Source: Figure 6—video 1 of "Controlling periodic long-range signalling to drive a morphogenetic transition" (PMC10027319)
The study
The authors image starved Dictyostelium (AX3) cells, which relay cAMP signals to one another, and combine single-cell tracking, optogenetics, physical blocks and modelling to ask how signalling waves are controlled.

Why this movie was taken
To measure signalling and movement of individual cells around a signalling centre. Unperturbed cells under agar express Flamindo2 (cAMP reporter, dimmer when internal cAMP rises) and H2B-mCherry (nuclei, for tracking). The panels are processed data, not raw images. Left: each tracked cell as a circle coloured by inferred internal cAMP (red high, blue low). Right: cell velocities as arrows at the same positions. A cross (black left, red right) is not explained for this movie. Recording began about 5 to 6 h after starvation, at a site where a wave had started to rotate. The printed clock (apparently h:min:s) runs from 00:05:00 to about 01:55:00; its zero is not stated. The field is probably about 1.2 mm wide; the scale bar length is not given, probably 100 µm.

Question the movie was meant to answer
How are cell signalling state, cell movement and cell distribution around the signalling centre related over time?

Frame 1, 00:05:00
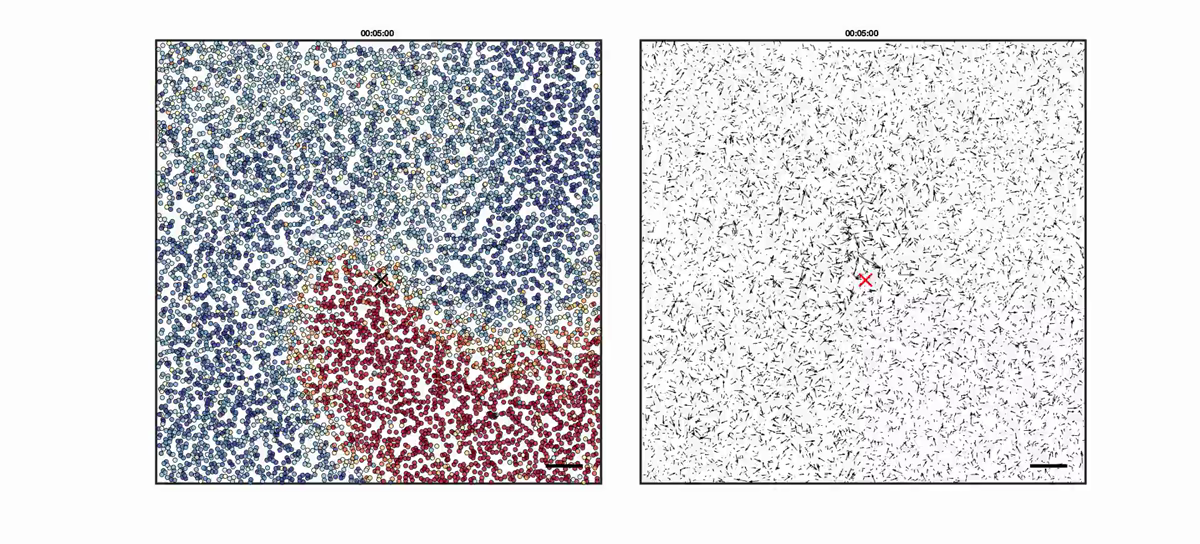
Starved Dictyostelium cells are relaying cAMP here as an excitable sheet. From other work, extracellular cAMP binds the receptor cAR1 and activates adenylyl cyclase ACA, so the cell makes cAMP and secretes some to excite its neighbours. Receptor desensitisation then shuts synthesis off, and phosphodiesterases clear the signal, leaving cells briefly refractory. The same receptors steer actin-driven chemotaxis up the gradient, toward the oncoming wave. A broken wave can curl around its free end into a self-sustaining rotor. The experiment asks how signalling, movement and cell crowding shape one another around that centre.

At this moment one broad, continuous territory of cells has high inferred internal cAMP, bounded by a narrow rim of intermediate cells, so neighbours are firing together. The territory ends bluntly beside the cross, as expected of a spiral wave's free tip, while the surrounding cells are low, either resting or refractory. One frame cannot reveal which edge is advancing or the direction of rotation.

Cells still cover the field fairly evenly, with no mound or streams. Most velocities are short and poorly aligned, but a patch of low-cAMP cells just beyond the tip moves faster, possibly an early chemotactic response. Coordinated inward migration is not yet evident.

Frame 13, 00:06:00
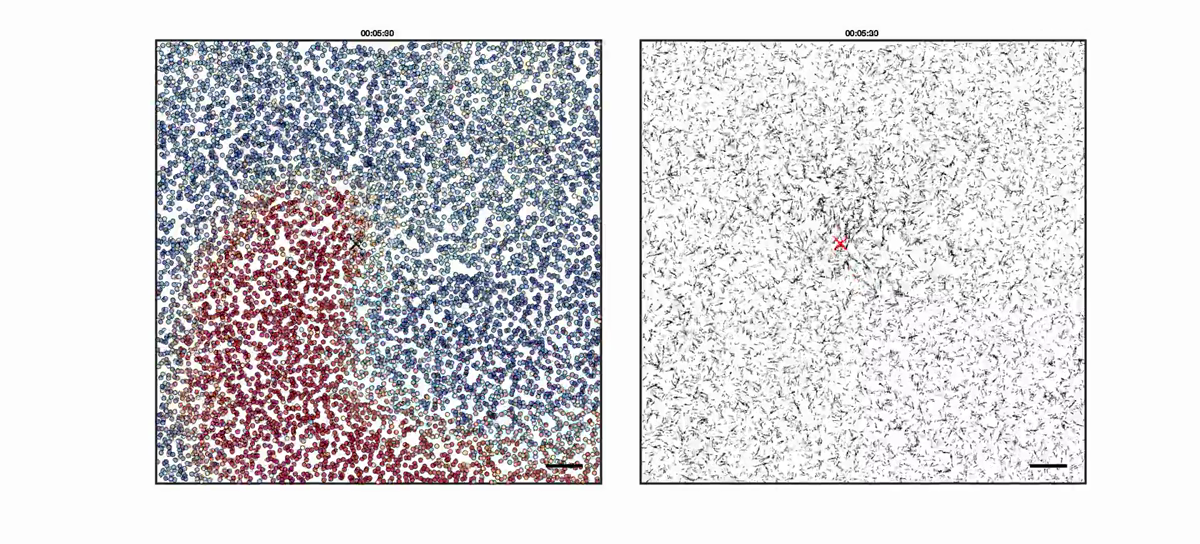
The cAMP wave is now clearly rotating: over a minute its front recruits cells on the outer side while the cells behind it shut down, so the firing territory turns clockwise around its tip. Its outer edge advances about 300 µm, if the field is 1.2 mm wide. Gaps between cells hardly shift, so activation is passing from cell to cell rather than being carried by migration. The low cells ahead were therefore excitable. Those behind have just fired and are probably refractory, with ACA shut off and internal cAMP degraded, which would keep the wave from turning back.

The cross follows the free end, shifting roughly 100 µm, so it probably marks the tracked spiral tip, which is circling or drifting rather than anchored to particular cells.

Cells around and just beyond the tip remain the fastest, with some now behind it too. Their directions are still mixed, and cell density is unchanged, so signalling is organised well before any visible gathering.

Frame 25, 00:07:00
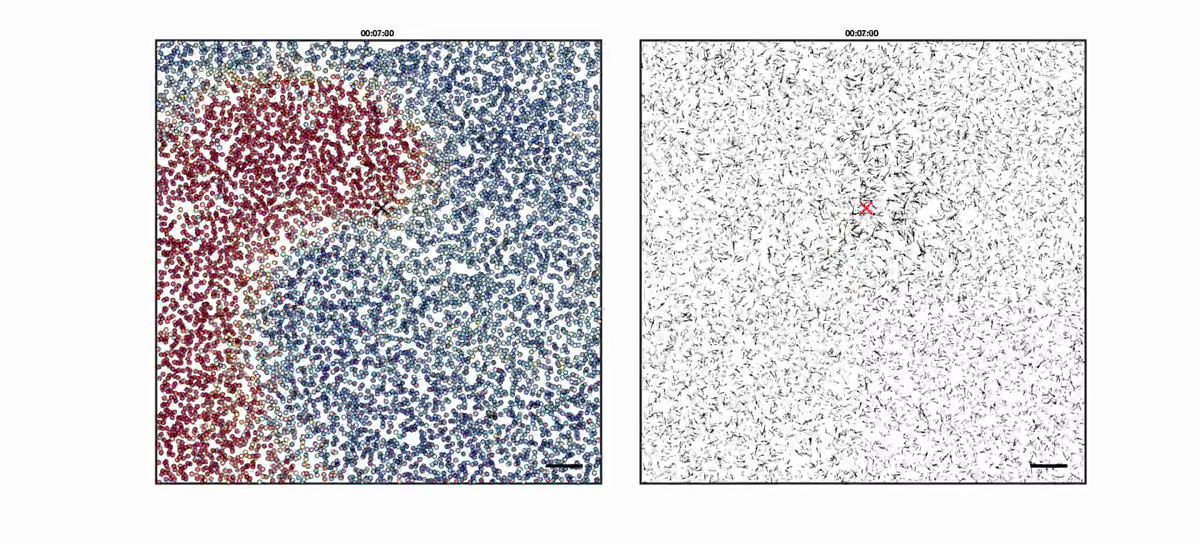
The rotor has turned roughly another fifth of a lap clockwise, so its tip now leads into previously quiet cells on the far side of the cross. The front again recruits nearly 300 µm of low cells beyond the tip, while the rear retreats at a similar pace and the trailing arm's cells shut down. The matched speeds suggest each cell fires for a set time, about 1.6 to 1.7 minutes, before receptor desensitisation and phosphodiesterases probably end its pulse. The cross stays at the tip's inner edge and shifts about another 120 µm, so the tip is still circling or drifting.

The fastest cells remain clustered around the tip and have shifted ahead of it. Many positions that were fast a minute ago now lie inside the firing territory and are slower, which fits brief chemotaxis toward an arriving wave. However, no equally fast band follows the outer front, so wave arrival alone may not explain this speed. Density has not visibly changed.

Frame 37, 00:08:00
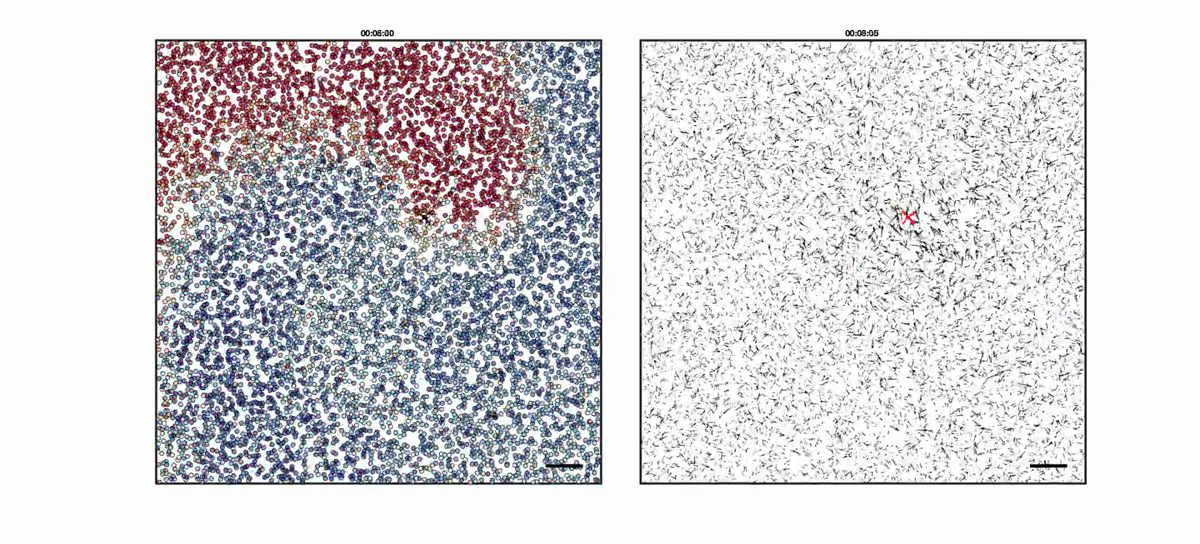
The rotor keeps turning clockwise: its tip now hooks round the cross into low-cAMP cells, while the trailing arm on the opposite side has shut off almost completely. Those arm cells decline through intermediate states over roughly half a minute, consistent with ACA desensitising and phosphodiesterase removing the remaining cAMP. Cells that have just fired are among the field's lowest, and those that shut off about two minutes ago read slightly higher, perhaps a post-pulse undershoot. Outer cells that will soon be re-excited are low again, however, so this small shift does not track recovery, and the reporter does not measure refractoriness directly.

The cross moves about another 115 µm, but its path now curves, favouring a circling tip over straight drift. At this pace a full turn would take a little over five minutes.

Fast cells again lead the tip, and moderately fast ones now extend more widely along the approaching front. This strengthens the link between wave arrival and motility, although movement is still strongest near the tip. Cells have not visibly gathered.

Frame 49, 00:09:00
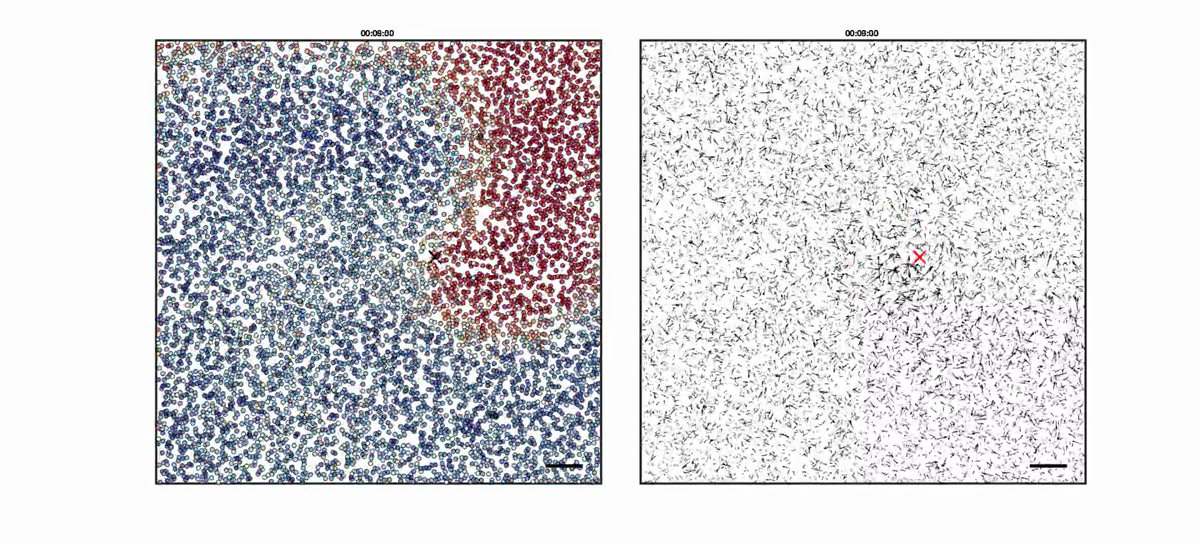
The rotor turns roughly another sixth of a lap clockwise, making about three quarters of a turn in four minutes, which fits a lap of about five and a half minutes. Its front recruits cells along the flank and about 250 to 300 µm beyond the old tip, while the arm on the opposite side shuts off almost completely. Low cells inside the curl begin to fire as the tip sweeps round the cross, which moves about 110 µm along a bending path, again favouring a circling tip.

The territory that fired most recently again holds some of the lowest cAMP readings, while cells that shut off about two minutes ago have risen slightly. This fits a brief undershoot after each pulse. Outer cells just ahead of the returning front are low again, so the reading does not show how excitability recovers. The tip is nevertheless turning toward cells that have been quiet longest, and these probably have resensitised cAR1 and ACA signalling.

The fastest cells have shifted to the near side of this upcoming path, with moderate movement along the outer front. Directions remain mixed and density is unchanged, so one passing pulse produces little net displacement.

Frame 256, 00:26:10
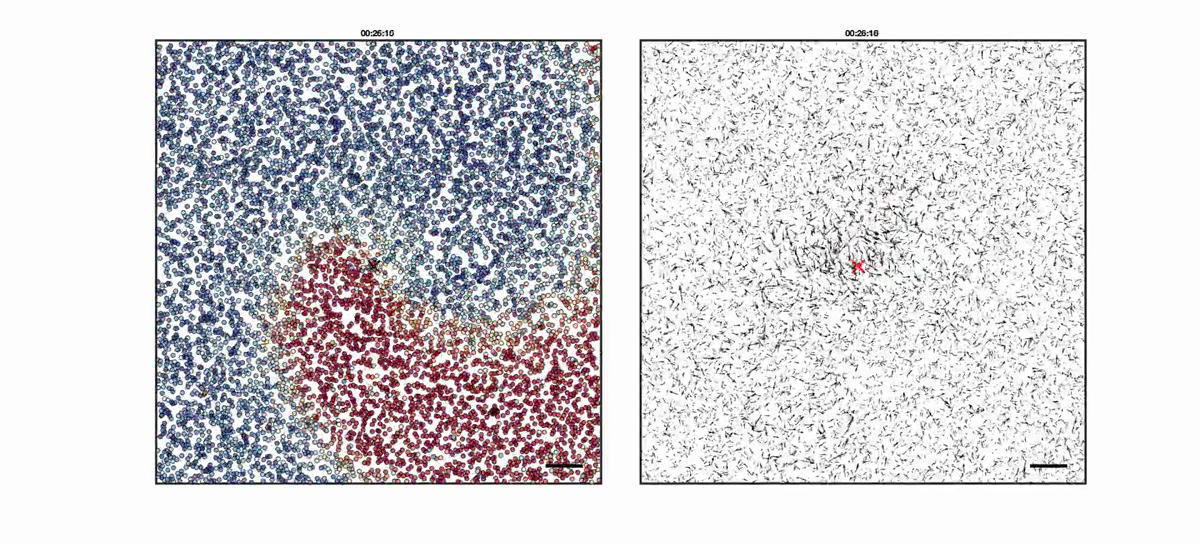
The rotor has persisted through a little over three further turns without visibly gathering cells, so signalling still runs ahead of morphogenesis. It still turns clockwise, but laps have shortened from about 5.5 to 4.9 minutes while each cell's pulse stays near 1.6 to 1.7 minutes. The quiet interval is therefore what shrinks, probably because cells recover sooner. The cross traces near-closed loops, about 200 µm across at first and now nearer 180 µm, settling that the tip circles. Cells inside the loop stay mostly low or intermediate while the surrounding sheet fires. The rhythm therefore seems to come from re-entry around this core rather than from a pacemaker cell.

Motility has also changed: fast cells form a denser, broader arc around the core and ahead of the tip, with neighbours' velocities locally more parallel. Their net movement here is a slow counterclockwise circling at about 1 µm per minute, with bursts near 4 µm per minute as each front arrives, so cells step toward the oncoming wave. Repeated pulses have probably polarised them better, and in other work also induce cAR1 and ACA. Distant cells respond weakly, drifting inward only about 0.3 µm per minute, and density is still nearly even.

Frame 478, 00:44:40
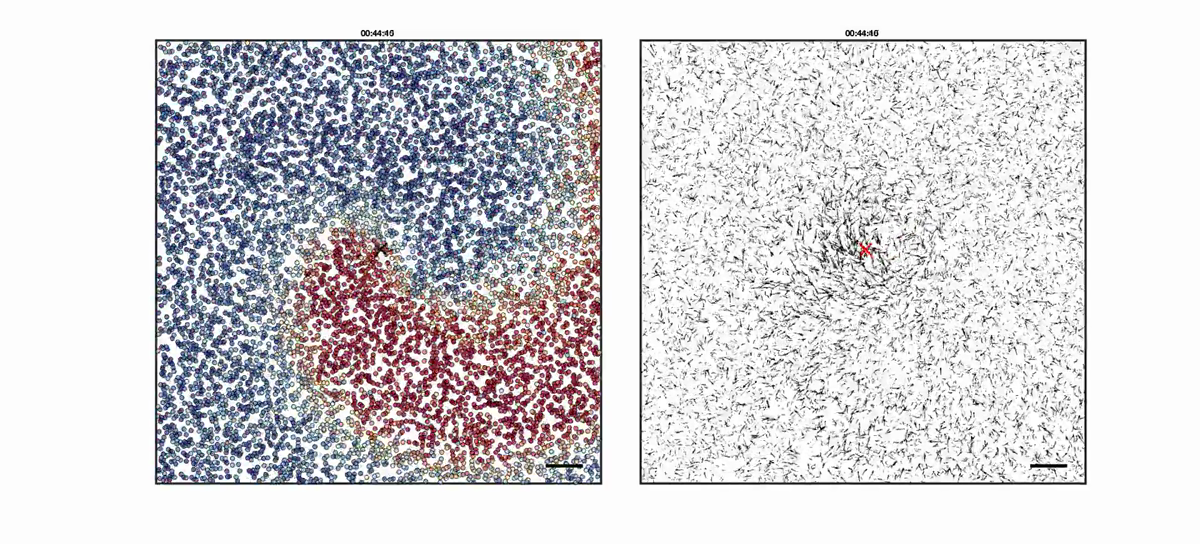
The cAMP rotor quickens over four more turns while the cells' motile response grows stronger and better organised. A lap now takes about 4.5 minutes, down from 4.9, and the cross circles a loop about 140 µm across. The core is tightening, probably because its cells recover excitability sooner.

Fast cells now surround the core more completely, and neighbours' velocities align in curved files. Around the core this movement is mainly counterclockwise circling, about 2 µm per minute against the clockwise wave, while the wider field creeps inward at only about 0.5 µm per minute. The fastest patch still leads the tip round each lap, and aligned cells now also extend outward along the approaching front, strengthening the case for chemotaxis toward each oncoming pulse. Motility probably strengthens as repeated pulses improve polarity and sensitivity.

Cells have not gathered into a mound or streams, but they are slightly denser in a ring 100 to 150 µm from the core's centre. A small sparse patch recurs inside it, possibly the first sign of cells being displaced around the core.

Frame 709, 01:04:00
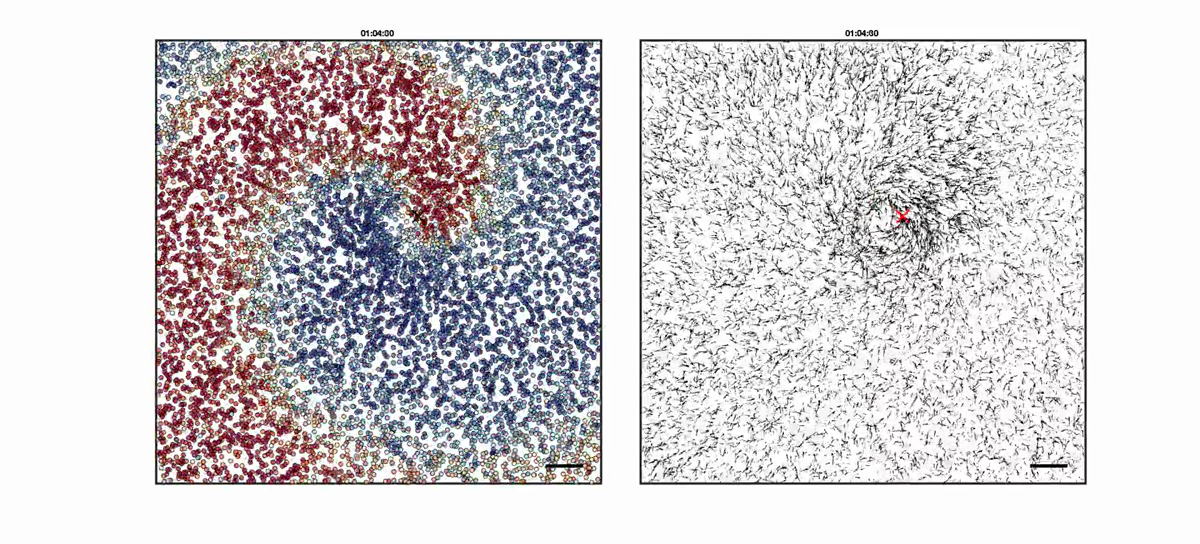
The starved cells have moved from signalling mainly in place toward collective gathering: successive cAMP pulses now produce an organised motile response across much of the field. A band of fast, locally parallel cells follows the wave front round and extends several hundred micrometres from the core. Each arriving front drives a burst of inward movement, about 2.7 µm per minute in the outer field. Behind the wave cells slow to under 1 µm per minute but on average do not turn back, as expected if they respond to the rising phase only.

Near the core, cells circle counterclockwise at about 3 µm per minute, against the clockwise wave, faster than they move inward. They form a curved ring enclosing a clearly sparser centre, which strengthens the earlier hint of displacement: cells chasing a front that runs round the core are probably carried around it rather than into it. Cells just outside look more crowded and partly aligned in short files, perhaps early streaming, with no compact mound.

The rotor now laps in about 4.1 minutes, its tip circles a loop about 110 µm across, and outer fronts have slowed from about 300 to 260 µm per minute. Crowding and faster recovery could both tighten the core, and fronts reaching cells before full recovery probably travel more slowly.

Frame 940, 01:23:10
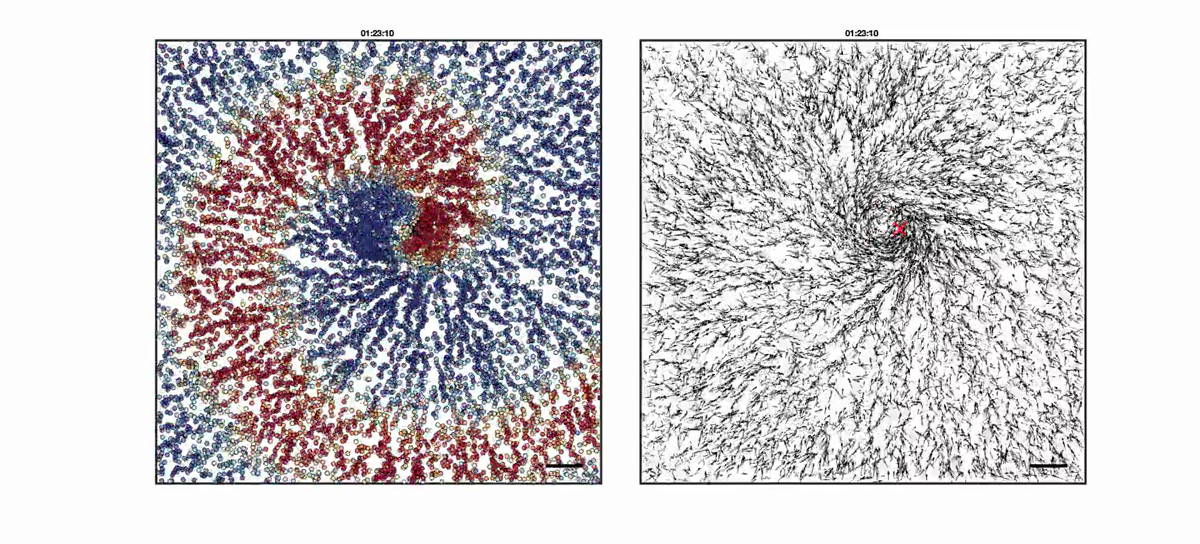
The starved cells have begun to aggregate: repeated bouts of chemotaxis have gathered scattered cells into radial streams feeding a crowded centre. Bare gaps now separate files of cells across the field, and velocities align along the streams before curving counterclockwise around the core. The hollow seen earlier has almost refilled. Cells still speed up as each wave arrives and slow after it passes. Inward drift has roughly doubled since the ring formed, to over 2 µm per minute. Streams probably form because cells follow cAMP released by those ahead, aided by adhesion in later stages.

The rotor has changed with them. It laps in about 3.7 minutes, its tip loop has shrunk to roughly 70 µm, and outer fronts now travel at only about 185 µm per minute against 300 at the start, so the spiral is wound more tightly. Half the crowded core fires while the other half is low, so the pulse circulates around the gathered cells. Fronts that reach cells before full recovery probably conduct more slowly. Core shrinkage need not be what shortens the lap: in another movie of the study, where an agarose block held the tip to a wide loop, laps still shortened to about 3.8 minutes by this time. Faster recovery as cells develop is therefore a likely contributor.

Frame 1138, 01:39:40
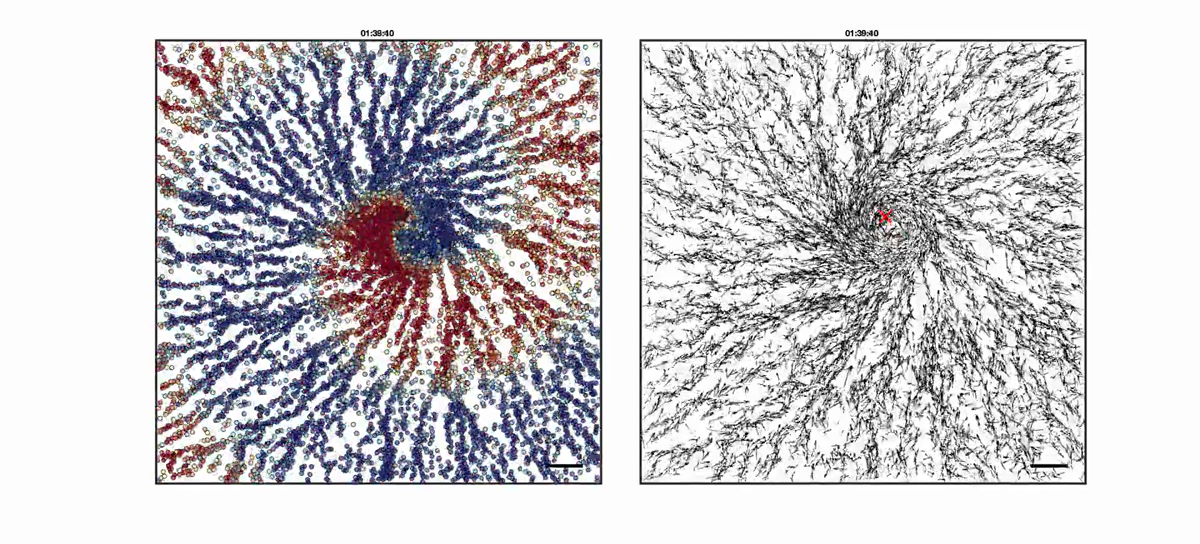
The starved cells have moved from early aggregation to established streaming: four or five more cAMP pulses have drawn them into thicker radial streams, with wider bare gaps reaching the field edges. The firing band crosses stream to stream as one coherent arc, so cAMP probably diffuses far enough to bridge the gaps.

Streams flow inward at about 4 µm per minute on average, rising above 6 µm per minute as each front arrives, and bend counterclockwise into the crowded core, opposite to the clockwise wave. Cells are therefore circling toward the oncoming pulse, as chemotaxis predicts. The core's centre has filled, making a continuous disc. The fastest patch still travels round with the tip, while the innermost cells remain slow.

The rotor now laps in about 3.7 minutes around a roughly 60 µm loop, so laps have stopped shortening even though gathering continues. Outer fronts travel at about 185 to 200 µm per minute, a third slower than at the start, so the tight spiral reflects both slower waves and shorter laps. The steady lap time suggests that recovery between pulses has reached a minimum, a guess the reporter cannot test.

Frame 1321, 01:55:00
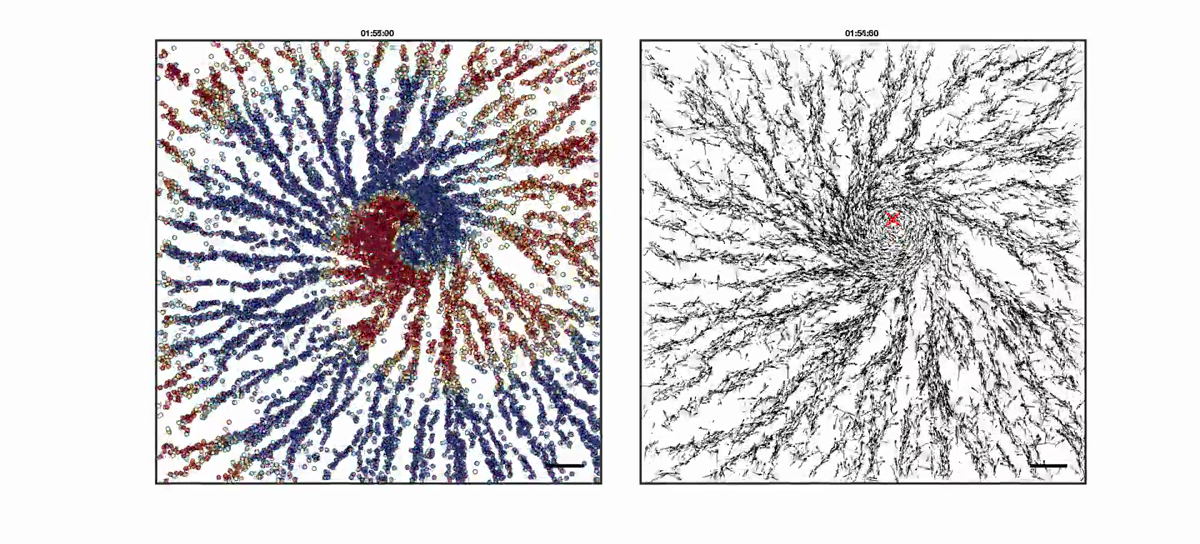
The starved cells have consolidated into a crowded disc, roughly 300 µm across, fed by thicker radial streams; the gaps are wider and hold fewer stray cells, so the streams have probably recruited many of them. Cells in the streams still surge inward at over 6 µm per minute as each front arrives, and they now keep moving at nearly 3 µm per minute between pulses. Those entering the disc bend counterclockwise against the clockwise wave. Inside, their short velocities align in nearly concentric arcs, suggesting a shift from inward chemotaxis to slow circling where crowding limits further approach. The centre now holds tracked cells, so its pale look in the velocity map reflects slow movement rather than an empty core.

The rotor laps in about 3.8 minutes around a loop 50 to 65 µm across, much as it did a quarter of an hour ago, and outer fronts travel at about 205 to 215 µm per minute, slightly faster than at the tightest winding. The fastest patch still circles the disc with each pulse. Signalling has therefore settled into a steady rhythm while cells go on gathering, so local density alone does not set the lap time. This flat projection cannot show whether a three-dimensional mound is forming.

